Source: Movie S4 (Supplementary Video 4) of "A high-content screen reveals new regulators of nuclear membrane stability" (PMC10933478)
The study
The authors build a fluorescent reporter for nuclear membrane rupture that can be read in fixed human cancer cells, and use it in an siRNA screen for proteins that affect nuclear stability.

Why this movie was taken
It belongs to the live-cell comparison of the new reporter with the standard one. The cells are U2OS RuptR, which stably express an shRNA against lamin B1 and two reporters. RFP-Cyto (mCherry-TagRFP-luciferase, 118 kD, no nuclear import or export signal) is designed to stay in the cytoplasm while the nucleus is intact. GFP-Nuc (GFP with a nuclear localization signal) marks the nucleus and is the standard rupture readout. Panels from left: RFP-Cyto, GFP-Nuc, merge (RFP-Cyto magenta, GFP-Nuc cyan). Single confocal slices, one every 3 min, clock in hh:mm from 00:00 to 02:00. Scale bar 10 µm. Which siRNA, if any, this cell received is not stated; thymidine S-phase arrest is likely but not stated for this movie.

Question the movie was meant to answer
How does each reporter distribute between nucleus and cytoplasm over time, and do the two give the same readout of nuclear integrity in this cell?

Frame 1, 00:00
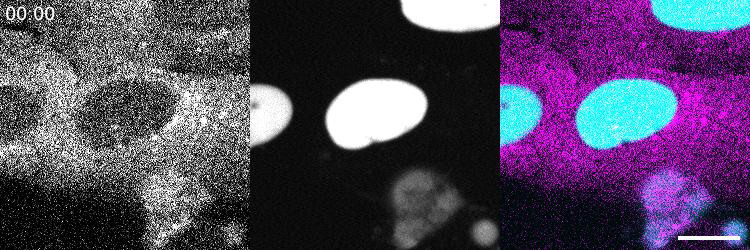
The nuclear envelope is keeping two protein pools apart in the central cell, so its nucleus starts the movie intact by both reporters. Importins carry GFP-Nuc through nuclear pores by its localization signal, and continued import holds it inside against leakage. RFP-Cyto, at 118 kD with no transport signal, is too large to pass the pores readily and stays where it was translated. Accordingly, GFP-Nuc fills the nucleus with almost none in the cytoplasm, while RFP-Cyto surrounds a darker nuclear area. The neighbour at the left shows the same separation.

Lamin B1 depletion is known to weaken the lamina and favour gaps where membrane can bulge and tear. The central nucleus has a notch and a rounded lobe on its lower side, possibly a weak site, but shape alone does not show a lamina gap. A rupture should let GFP-Nuc spill out and RFP-Cyto flow in; after repair, import would recover GFP-Nuc, whereas RFP-Cyto should remain trapped. The movie tests whether the two agree. GFP-Nuc is displayed near saturation, so a modest nuclear loss could be missed and cytoplasmic gain is the safer sign.

The lobulated body below contains both reporters, probably a dying cell or its fragments, so it is no guide to rupture.

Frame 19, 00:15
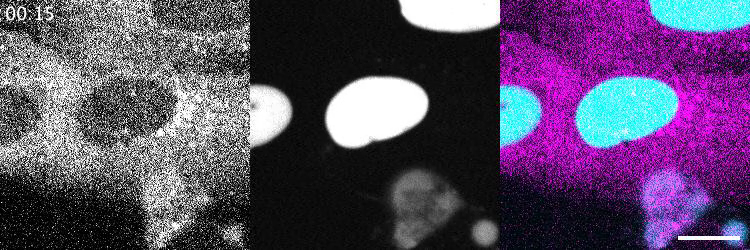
The central nucleus is still intact: its envelope has held both protein pools apart for 15 minutes, and the two reporters agree. GFP-Nuc stays in the nucleus with no rise in the cytoplasm, and RFP-Cyto stays excluded, with no visible filling of the nuclear area. The neighbour at the left, whose GFP-Nuc is less saturated, also shows no clear loss.

A rupture hidden between the 3-min samples is unlikely. In other ruptured cancer cells, GFP-Nuc usually takes many minutes to be reimported, and any RFP-Cyto that entered should have remained. The steady exclusion also suggests that RFP-Cyto does not pass intact pores appreciably on this timescale, though the noisy signal could hide a slight leak.

The notch and lobe persist without a growing bleb, so this fold is probably a stable feature of nuclear shape, and so far nothing marks it as a failing site.

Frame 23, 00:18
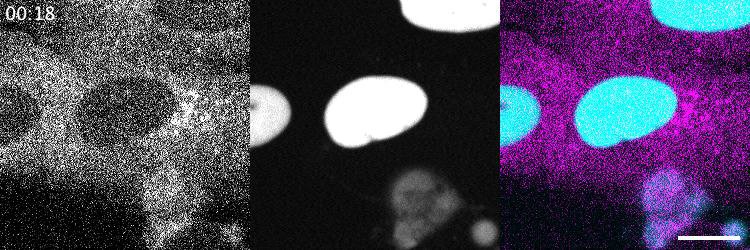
The central nucleus remains intact, and both reporters still say so: GFP-Nuc is confined to the nucleus with no rise in the surrounding cytoplasm, and the nuclear area still excludes RFP-Cyto. The left neighbour behaves the same way, and the notch and lobe on the central nucleus have not opened into a bleb.

RFP-Cyto looks somewhat dimmer than three minutes earlier, but the drop is shared by neighbouring cytoplasm and the probably dying body below, so it is more likely a fluctuation in imaging than loss of protein from this cell. A rupture would instead narrow the difference between nucleus and cytoplasm as RFP-Cyto flowed in, and GFP-Nuc would appear outside. Neither happens here, so the nuclear-to-cytoplasmic contrast, rather than absolute RFP-Cyto brightness, is the meaningful readout of envelope integrity.

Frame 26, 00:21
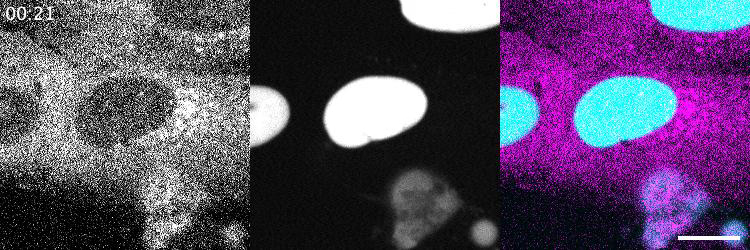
The central nucleus is still largely closed, with GFP-Nuc held inside and no spill beyond a barely measurable haze in the cytoplasm, while RFP-Cyto stays outside a clearly darker nuclear area. RFP-Cyto has brightened again across the central cell, its neighbours and the probably dying body. A rebound shared this widely within three minutes supports the earlier view that the dip was an imaging fluctuation, since synthesis or loss of the protein would not move in step across separate cells. The rise over the nucleus mostly follows this general brightening: relative to the adjacent cytoplasm it is about 0.55, against about 0.51 at the start, too small a difference to show entry from one sample.

The RFP-Cyto-rich cluster beside the nucleus, on the side away from the left neighbour, was already present and stays outside the envelope. It may be reporter accumulated in lysosomes, because red fluorescent protein resists degradation there better than GFP does [PMC9385206], but no organelle marker tests this. GFP-Nuc does not bulge or leak toward it, so it does not mark a rupture site.

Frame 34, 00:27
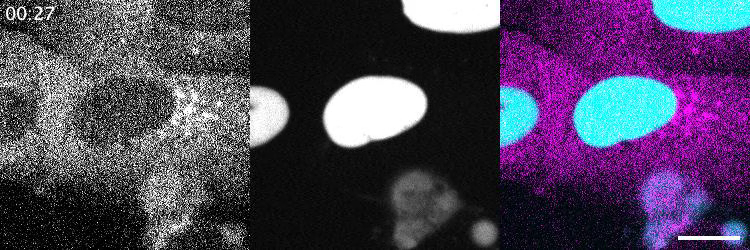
The central nucleus still excludes RFP-Cyto at 27 minutes, but slightly less than at the start. Its nuclear signal is now about 0.56 of that in the adjacent cytoplasm, against 0.51 at 00:00, while the left neighbour stays near 0.47. The faint GFP-Nuc haze in its cytoplasm is also marginally above its starting level, with no bleb or burst from the lobe or notch. Changes this small could be noise if either stood alone, but both lie in the direction that a weak two-way leak would give, so this cell needs to be followed against its neighbours.

The change easiest to see is in the cytoplasm beside the nucleus, where the RFP-Cyto-rich cluster now resolves into more separate puncta in a different arrangement. Such rearrangement over minutes fits mobile vesicles and modestly supports the lysosome idea, although movement through the confocal slice or lower diffuse signal could also make puncta stand out. If the reporter is held in such compartments, that fraction could not enter the nucleus, so the diffuse cytosolic pool is the one to follow.

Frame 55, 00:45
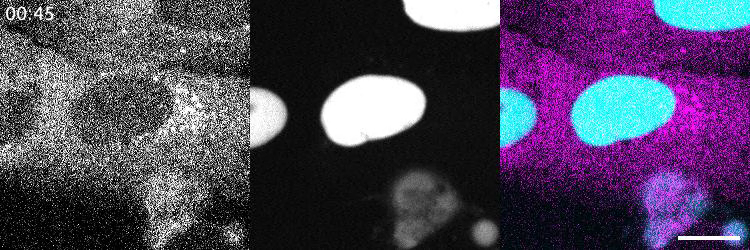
RFP-Cyto is entering the central nucleus slowly. Its nuclear signal has risen to about 0.64 of the adjacent cytoplasm, from about 0.51 at the start, through small gains with no single step. The left and upper neighbours' nuclei keep their starting ratios, so neither brightness flicker nor ordinary pore passage explains the gain. GFP-Nuc still fills the nucleus, but the faint haze in this cell's cytoplasm is now about one and a half times its starting level. A weak leak in both directions probably explains the pair: importins keep returning GFP-Nuc, whereas RFP-Cyto, without a transport signal, simply accumulates. The notch has not opened into a bleb and is slightly shallower than at 00:00, so nothing marks it as the site of leakage.

The RFP-Cyto puncta beside the nucleus repeatedly clump and separate but remain in the same juxtanuclear region. The separation noted at 00:27 was therefore part of this continual reshuffling, not a lasting dispersal. Such local motion would suit lysosomes gathered near the microtubule-organizing centre, a common arrangement in cultured cells, but neither structure is marked here.

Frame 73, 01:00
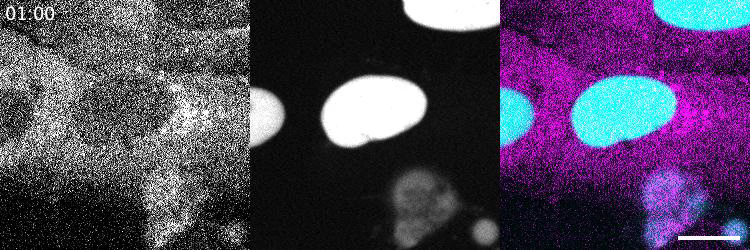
The central nucleus keeps gaining RFP-Cyto: its signal is now about 0.69 of the adjacent cytoplasm, so the softer boundary at 01:00 is part of a steady rise and not flicker. The left and upper neighbours' nuclei remain near 0.46 and 0.66, close to where they began, which shows that RFP-Cyto exclusion can hold for an hour and that the fault belongs to this nucleus. GFP-Nuc still looks confined, but its faint cytoplasmic haze has grown to about 1.7 times its starting level and stops at the border with the upper cell. No burst of GFP-Nuc appears at any sample, and the notch and lobe keep their shape, so there is no sign of an abrupt tear.

The reporters therefore begin to diverge as practical readouts, because RFP-Cyto accumulates visibly while the GFP-Nuc loss is only a trace. Lamin B1 depletion probably raises the risk of a small persistent gap, and looser pores would look similar; neither is labelled. The juxtanuclear puncta go on reshuffling in place.

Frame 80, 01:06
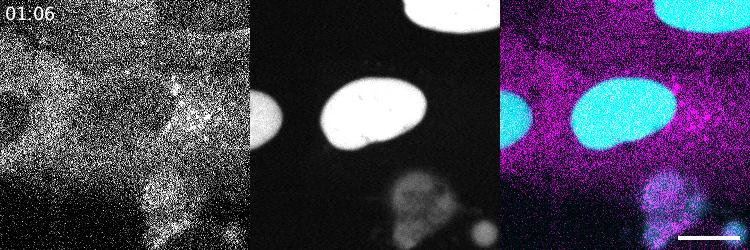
The central nucleus continues to fill slowly with RFP-Cyto through 01:06. The cytoplasm has dimmed since 01:00, but so have the neighbours, and the nuclear signal has fallen less than any of them, reaching about 0.74 of the adjacent cytoplasm. The narrowing contrast is therefore real gain and not just dimming; the left neighbour's nucleus remains near 0.44. GFP-Nuc stays inside a smooth outline at 01:03 and 01:06, with no bleb at the notch or lobe and only the same faint, slowly growing cytoplasmic haze. That fits a low, continuing leak better than a sudden opening, which should send out a pulse of GFP-Nuc.

The juxtanuclear RFP-Cyto puncta have rearranged again, with one small group now close against the nuclear edge and the main cluster less prominent. This fits vesicles moving locally or drifting through the confocal slice. GFP-Nuc does not leak beside them, so nothing suggests that they mark damage to the envelope.

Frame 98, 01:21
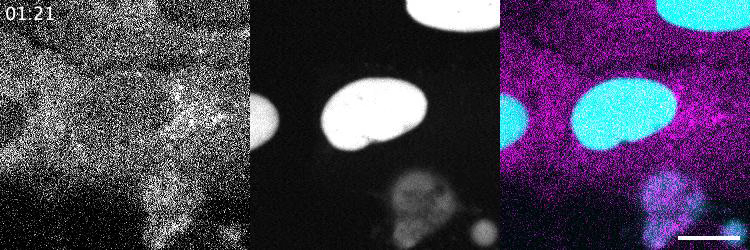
The central nucleus has gone on gaining RFP-Cyto, to about 0.82 of the adjacent cytoplasm at 01:21, while the left neighbour's nucleus stays near half of its own. The gain is kept from sample to sample, as expected for a large protein that has no export signal. GFP-Nuc still fills the nucleus, but its cytoplasmic haze rose slightly at 01:09 and has stayed near 2.4 times its starting level. It neither bursts nor clears, so the leak probably continues at a low rate, with import returning most of the GFP-Nuc that escapes.

The notch beside the lower lobe has deepened from about 0.3 to 0.5 µm since 01:06. That could be bending of the nuclear surface by cytoskeletal forces. The RFP-Cyto gain was already well under way and no GFP-Nuc bleb grows here, so the notch is not shown to be the source.

The RFP-Cyto puncta keep regrouping in the same juxtanuclear zone. The left neighbour's nucleus has moved about half a micrometre farther from the central cell while still excluding RFP-Cyto, so this displacement is not accompanied by loss of its barrier.

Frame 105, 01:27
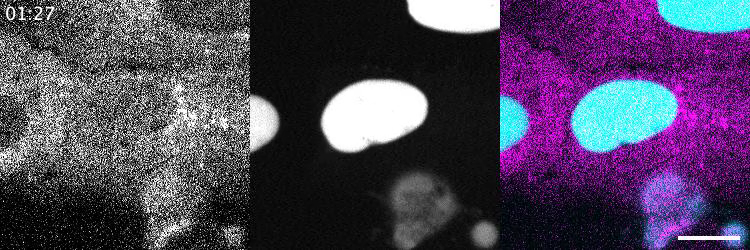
The central nucleus has lost most of its RFP-Cyto exclusion by 01:27, with nuclear signal about 0.88 of the adjacent cytoplasm, while the left neighbour's nucleus stays near 0.45. The protein appears to be inside the nucleus and not merely above or below it: a few intranuclear patches, probably nucleoli, stay darker as the surrounding nucleoplasm brightens, and GFP-Nuc keeps a similarly sharp outline. Because this nucleus excluded RFP-Cyto clearly at 00:00, the entry happened during the movie.

GFP-Nuc on its own would still read as intact, since its faint cytoplasmic haze has not changed since 01:21 and no bleb has formed. Continued import can restore GFP-Nuc that leaks out, whereas RFP-Cyto integrates even a slow leak. The notch has kept the depth it had at 01:21.

The RFP-Cyto puncta regroup into a chain along the nuclear edge and a separate cluster farther out. They are probably vesicles moving locally outside the envelope, since GFP-Nuc does not escape beside them.

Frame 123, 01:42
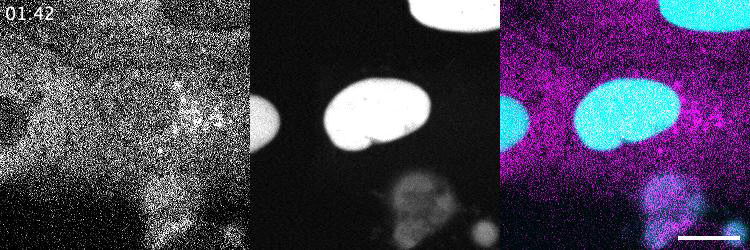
RFP-Cyto in the central nucleus rises from about 0.88 to about 1.0 of the adjacent cytoplasm between 01:27 and 01:42, so the barrier no longer maintains a visible difference. The overall dimming at 01:42 affects neighbours as well and does not alter this ratio. The left neighbour's nucleus remains near 0.45, which rules out a change common to the field. GFP-Nuc still fills the nucleus, with only a faint cytoplasmic haze about two and a half times its starting level and no burst or bleb. The two reporters now give different readings of the same nucleus: RFP-Cyto records accumulated leakage, while GFP-Nuc mostly shows that import continues.

The notch beside the lower lobe deepens from about 0.5 to 0.65 µm. This follows most of the RFP-Cyto gain, so it is more likely an independent pull on the nucleus or a consequence of a weaker envelope than the original cause.

The RFP-Cyto puncta gather into a brighter group around 01:36, then spread into smaller spots by 01:42, continuing the local reshuffling that probably reflects vesicle movement.

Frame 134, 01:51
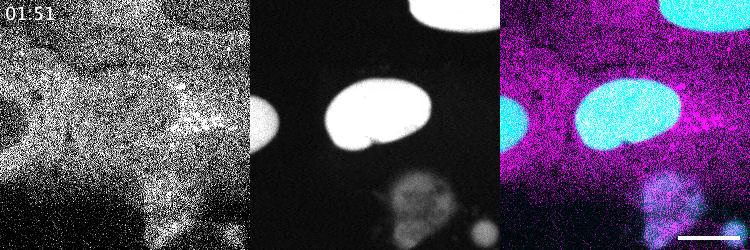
The central nucleus stays filled with RFP-Cyto through 01:51, at about the level of the adjacent cytoplasm and little changed since 01:42. The brightening at 01:51 is shared by the cytoplasm and neighbouring cells, so it is not a further pulse of entry; the levelling suggests that the diffuse pool has nearly equalized across the envelope. Only the thicker or punctate cytoplasm beside the nucleus still looks brighter than it. The left neighbour keeps its sharp exclusion. GFP-Nuc remains concentrated in the nucleus, with an unchanged faint cytoplasmic haze and no bleb at the lower lobe, so import is evidently still working.

The notch holds its deeper shape without bulging.

The RFP-Cyto puncta line up along the nuclear edge at 01:45 and 01:48, then look like a denser patch by 01:51. They remain in the same juxtanuclear zone, so this is probably more local vesicle regrouping, with the general brightening exaggerating the final patch.

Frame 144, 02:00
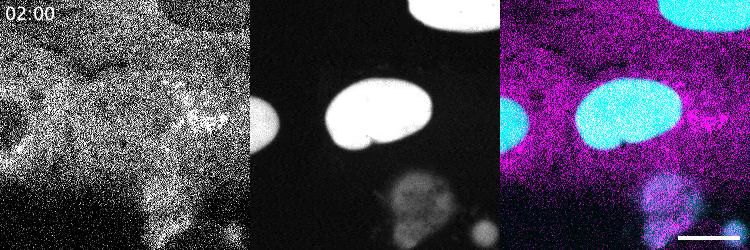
The central nucleus ends the two hours filled with RFP-Cyto to about the level of the adjacent cytoplasm, twice its starting ratio. The left and upper neighbours' nuclei are still clearly darker than their own cytoplasm, at about 0.46 and 0.64, much as at 00:00. The intranuclear patches, probably nucleoli, now stand out as darker areas because the nucleoplasm around them has brightened, which places the protein within the nucleus.

GFP-Nuc stays concentrated inside the same notched outline, with only a faint cytoplasmic haze somewhat more than twice its starting level. A slow leak in both directions, with import returning GFP-Nuc, probably explains the difference. GFP-Nuc then reports that import still outpaces loss, and RFP-Cyto reports the sum of past leakage. Whether the route is a tiny envelope gap or altered pores is not visible.

The juxtanuclear RFP-Cyto puncta gather, spread and end as a chain leading to a cluster, probably continued vesicle movement. The gap along the border with the upper cell deepens slightly, suggesting minor edge movement unrelated to nuclear integrity.

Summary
U2OS RuptR cells keep the reporters apart by import and size: importins concentrate GFP-Nuc in the nucleus, while 118-kD RFP-Cyto passes intact pores poorly. The central nucleus starts with about half as much RFP-Cyto signal as the adjacent cytoplasm, as does its left neighbour. This ratio creeps up from about 00:21-00:27, passes 0.64 at 00:45, 0.69 at 01:00 and 0.88 at 01:27, and levels near 1.0 from about 01:42. The left and upper neighbours' nuclei keep their starting ratios throughout, so shared flicker does not explain the change. Intranuclear patches, probably nucleoli, stay darker as the nucleoplasm brightens, so the protein is inside.

GFP-Nuc stays concentrated in the nucleus, but a very faint haze in this cell's cytoplasm more than doubles over the same period and stops at the border with the upper cell. There is no GFP-Nuc burst and no bleb. The best reading is a slow, lasting, two-way leak in one nucleus, with import masking the GFP-Nuc side. No tear was seen directly.

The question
The reporters agree for roughly the first 20 minutes, when GFP-Nuc is nuclear and RFP-Cyto is excluded. They then diverge: by 01:00 RFP-Cyto exclusion is visibly weaker, and from about 01:42 it is essentially gone, while GFP-Nuc at normal display still reads as intact. They therefore do not give the same readout in this cell. The authors' legend calls it a false positive, meaning that RFP-Cyto scores the nucleus as ruptured without a rupture by the standard readout.

The name should not be taken to mean that nothing crossed the envelope. RFP-Cyto truly enters, and the GFP-Nuc haze suggests some loss outward. But the pattern differs from the clearest rupture in the companion movies, where GFP-Nuc floods the cytoplasm and then clears while RFP-Cyto fills the nucleus within one 3-min interval. Near-saturated GFP-Nuc display hides any modest nuclear loss. One cell cannot show how often this happens.

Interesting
RFP-Cyto enters over more than an hour without an obvious step. Looser pores, a tiny persistent gap or many very small ruptures could do this. Pores are not an absolute size filter, since proteins as large as 200 kDa can cross given enough time [PMC9437005], but the neighbours show that pore passage alone is normally too slow here. Early apoptosis can also raise pore permeability [PMC7184752], though this nucleus does not condense or fragment. Smaller reporter fragments made only in this cell are possible but would not explain the GFP-Nuc haze. I am confident of the gradual gain, not of its cause. Unsaturated GFP-Nuc, cGAS or BAF to mark exposed chromatin, photobleaching of nuclear RFP-Cyto, dextrans of known size, a caspase sensor and a blot for fragments would separate these.

The notch beside the lower lobe deepens from about 0.3 to 0.65 µm between about 01:06 and 01:40, after RFP-Cyto entry has begun. It is therefore unlikely to be the initial cause, though it could reflect a weakened envelope or cytoskeletal pull. Labelled lamin A/C and actin in z-stacks, with actomyosin inhibition, would test it.

RFP-Cyto puncta gather and spread beside one end of the nucleus throughout. They are probably mobile lysosomes holding degradation-resistant red protein [PMC9385206], with moderate confidence. LAMP1 or LysoTracker would test their identity, and nocodazole would test whether their motion needs microtubules.

